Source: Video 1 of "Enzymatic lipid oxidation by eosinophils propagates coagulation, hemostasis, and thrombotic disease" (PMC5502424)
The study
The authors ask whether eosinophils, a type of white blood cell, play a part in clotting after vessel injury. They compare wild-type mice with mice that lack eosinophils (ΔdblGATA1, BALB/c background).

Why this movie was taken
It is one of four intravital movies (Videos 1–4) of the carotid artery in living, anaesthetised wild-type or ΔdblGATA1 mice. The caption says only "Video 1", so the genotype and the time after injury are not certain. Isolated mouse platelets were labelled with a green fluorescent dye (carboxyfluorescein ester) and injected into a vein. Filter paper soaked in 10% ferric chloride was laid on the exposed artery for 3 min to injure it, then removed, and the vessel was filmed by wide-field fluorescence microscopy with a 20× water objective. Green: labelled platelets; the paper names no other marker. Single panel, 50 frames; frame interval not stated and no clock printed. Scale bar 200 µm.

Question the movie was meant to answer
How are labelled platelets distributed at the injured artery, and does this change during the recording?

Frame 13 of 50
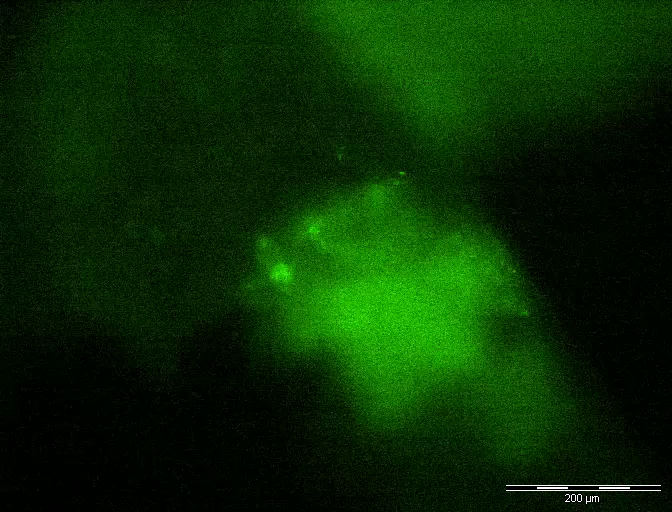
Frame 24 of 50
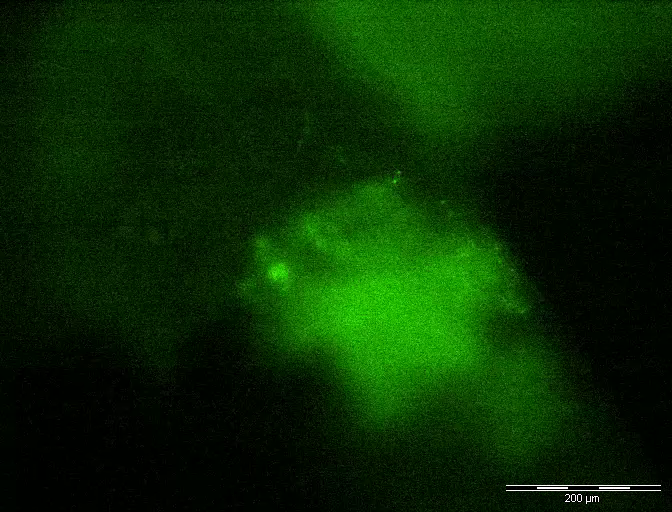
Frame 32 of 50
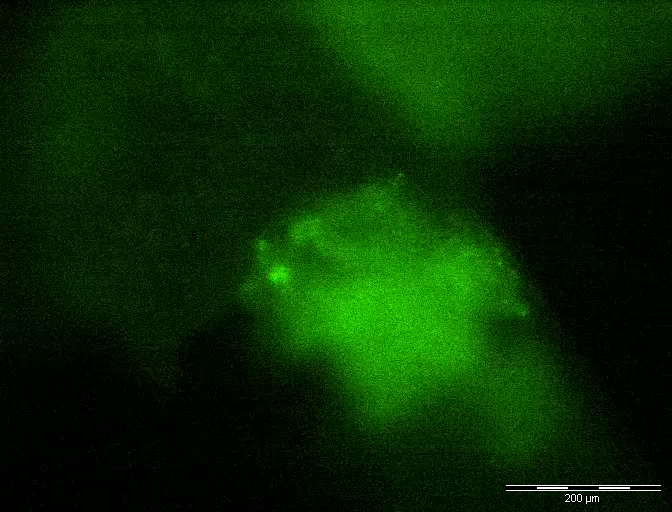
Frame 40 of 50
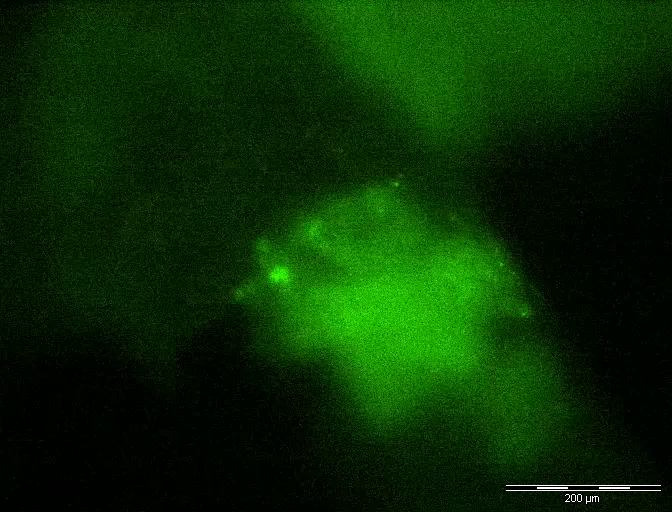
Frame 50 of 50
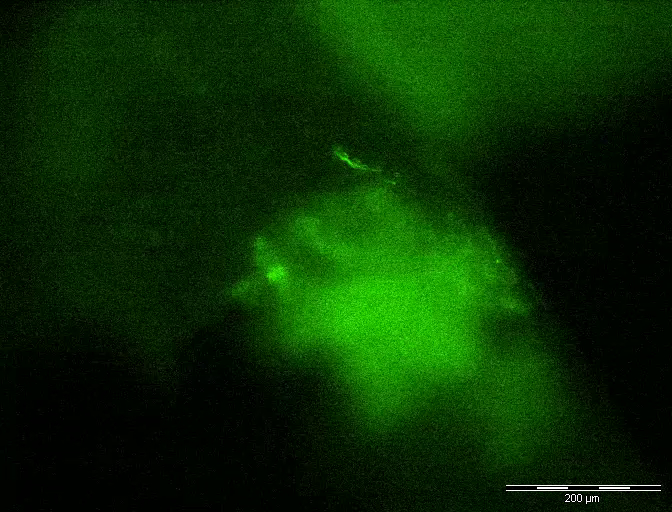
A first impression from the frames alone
Two labelled bodies 18 frames apart seem to take the same two-step route: same margin site, then the same off-margin site. Seen: frame 29 shows an elongated body on the margin, and frame 30 a compact body about 50 µm further along and outside it. In frame 47 an elongated body lies on the margin again, and in frame 48 that body is gone while a faint speck lies off the margin. Measured by eye against the brightest aggregate, which removes wall motion, the two margin positions agree within a few µm, and so do the two off-margin positions. Frames 29 and 47 fall in different parts of the motion cycle, so focus alone is a weak explanation. The notes do not report the frame 47 margin body. Inference: the clot may have a fixed launch point and a fixed catch point, such as exposed von Willebrand factor, fibrin or unlabelled clot, or local flow may funnel bodies along one track. The frame 48 speck is faint, so the repeat rests on one strong and one weak pair.

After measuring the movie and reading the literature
Platelet clumps may share a path along clot
In one mouse artery movie, five of nine bright platelet clumps detected along the edge of a forming clot were followed in the next frame by one nearer its tip, but start and stop places scatter, so there is no evidence for a fixed launch point and catch point.

The first reader saw a labelled body on the edge of the platelet deposit in frame 29 and one farther along, off the edge, in frame 30, and thought frames 47 and 48 repeated both positions. It proposed a fixed launch point and a fixed catch point.

What cannot be tested here comes first: flow direction, frame interval and body identity are unknown and no adhesive protein was imaged, so any cause is inference.

The bodies are real. After registration the two margin positions lie 10.4 µm apart and the two off-margin positions 5.3 µm, with tip landmarks stable to about 1 px. The faint frame 48 speck exceeds anything along that edge in quiet frames (20.3 against 11.4).

The fixed-site reading is not supported. Pairs 10→11 and 18→19 make the same kind of move, and 22→23 a shorter one. Among the four clear pairs, starts differ by up to 28 µm and ends by up to 26 µm; the reported pair ends closest of six comparisons, and scattered simulated events give such a pair in 7-46% of runs. A weak speck lay near the supposed catch point in frame 46, before the second body appeared, and only a fifth of the light survives from frame 47 to 48, whereas 29→30 keeps nearly all of it.

A weaker regularity may remain. Of nine bodies detected short of the tip area, five are followed in the next frame by one 10-65 µm nearer the tip; four are not. Against random frames this gives p = 0.007, but when bursts in time are preserved it is 0.07, and that stricter test never passes 0.05 at any threshold. Backward steps also occur, three against six forward. The simplest account is still clumps riding a surface layer of blood, but unrelated bodies arriving in bursts remain a serious rival. The frame 46-50 body and thread extend the other way, so an eddy is possible.

The route is seen in none of the other three movies: V2 shows no bodies above threshold, V3 scattered ones on or crossing the edge, V4 mainly streaks.

The paper identifies this movie as wild type, 5 min after injury. Fig. 2G plots occlusion timing only, Fig. 6 shows vena cava clots and bleeding, and no single bodies are described. Surface streams and vortices beside aggregates are known in microchannels (PMC3806794), and shed emboli have been counted in mouse carotid (PMC2853564). At most this is a modest one-movie example of known behaviour.

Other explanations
UNRELATED BODIES, ARRIVING IN BURSTS (about 30%). For: the catch area is busy, with bodies or threads in or near it in frames 11-12, 19, 30-31, 46 and 48-50; the shuffle that keeps bursts gives p = 0.07 or more except 0.06 at one threshold; light is not conserved in three of five pairs. Against: forward steps outnumber backward ones at every threshold; 29→30 and 18→19 conserve light.

FIXED LAUNCH POINT AND FIXED CATCH POINT (about 5%). For: sites of 29/30 and 47/48 agree within 10 and 5 µm; the frame 30 body stays near in frame 31, shifted about 9 px (12 µm). Against: other pairs start up to 28 µm and end up to 26 µm apart; 7-46% of simulations give such closeness; no binding molecule was imaged.

FOCUS, WALL MOTION OR COMPRESSION (about 7%). For: the wall moves through about 11 px vertically in a cycle of about four frames, and frames 10, 18, 22 and 29 share the high-offset phase, so margin visibility in those may depend on phase. Against: frame 47 is in the opposite phase; other high-offset frames are near blank at the site; tip residuals are 1 px or less.

FRAME 48 SPECK IS NOISE: rejected.

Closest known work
PMC3806794 (opened), the nearest: microfluidic stenosis. Same: thin streams skimming the surface feed a growing platelet aggregate; capture is semi-stable; a vortex forms beside the aggregate as it grows. Differs: in vitro, fixed geometry. Left as new: only a one-movie, statistically borderline in vivo example of repeated next-frame moves toward the tip of a carotid clot.

PMC2853564 (opened by keyword): mouse carotid plaque rupture; fluorescent emboli shed from thrombi are counted. Same: labelled bodies leave an unstable arterial thrombus. Differs: event counts; the passages read map no launch or landing sites.

PMC8827456 (not opened; search entry only): model of thrombus growth under flow with single-platelet resolution; related method only.

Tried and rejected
Frame 48 speck as noise: rejected. Fixed object at the margin or off-margin site: rejected. Registration error at the tip: rejected (residual 1 px or less). Repeat in V2-V4: not found; the scale bar moved with registration in V3 and V4 and gave false events, which were ignored. My first succession test (4 of 4, p = 0.0006) was post hoc and is replaced by a check, which weakens it. Flow direction in V1 could not be fixed: the frame 30 streak gives only an axis.

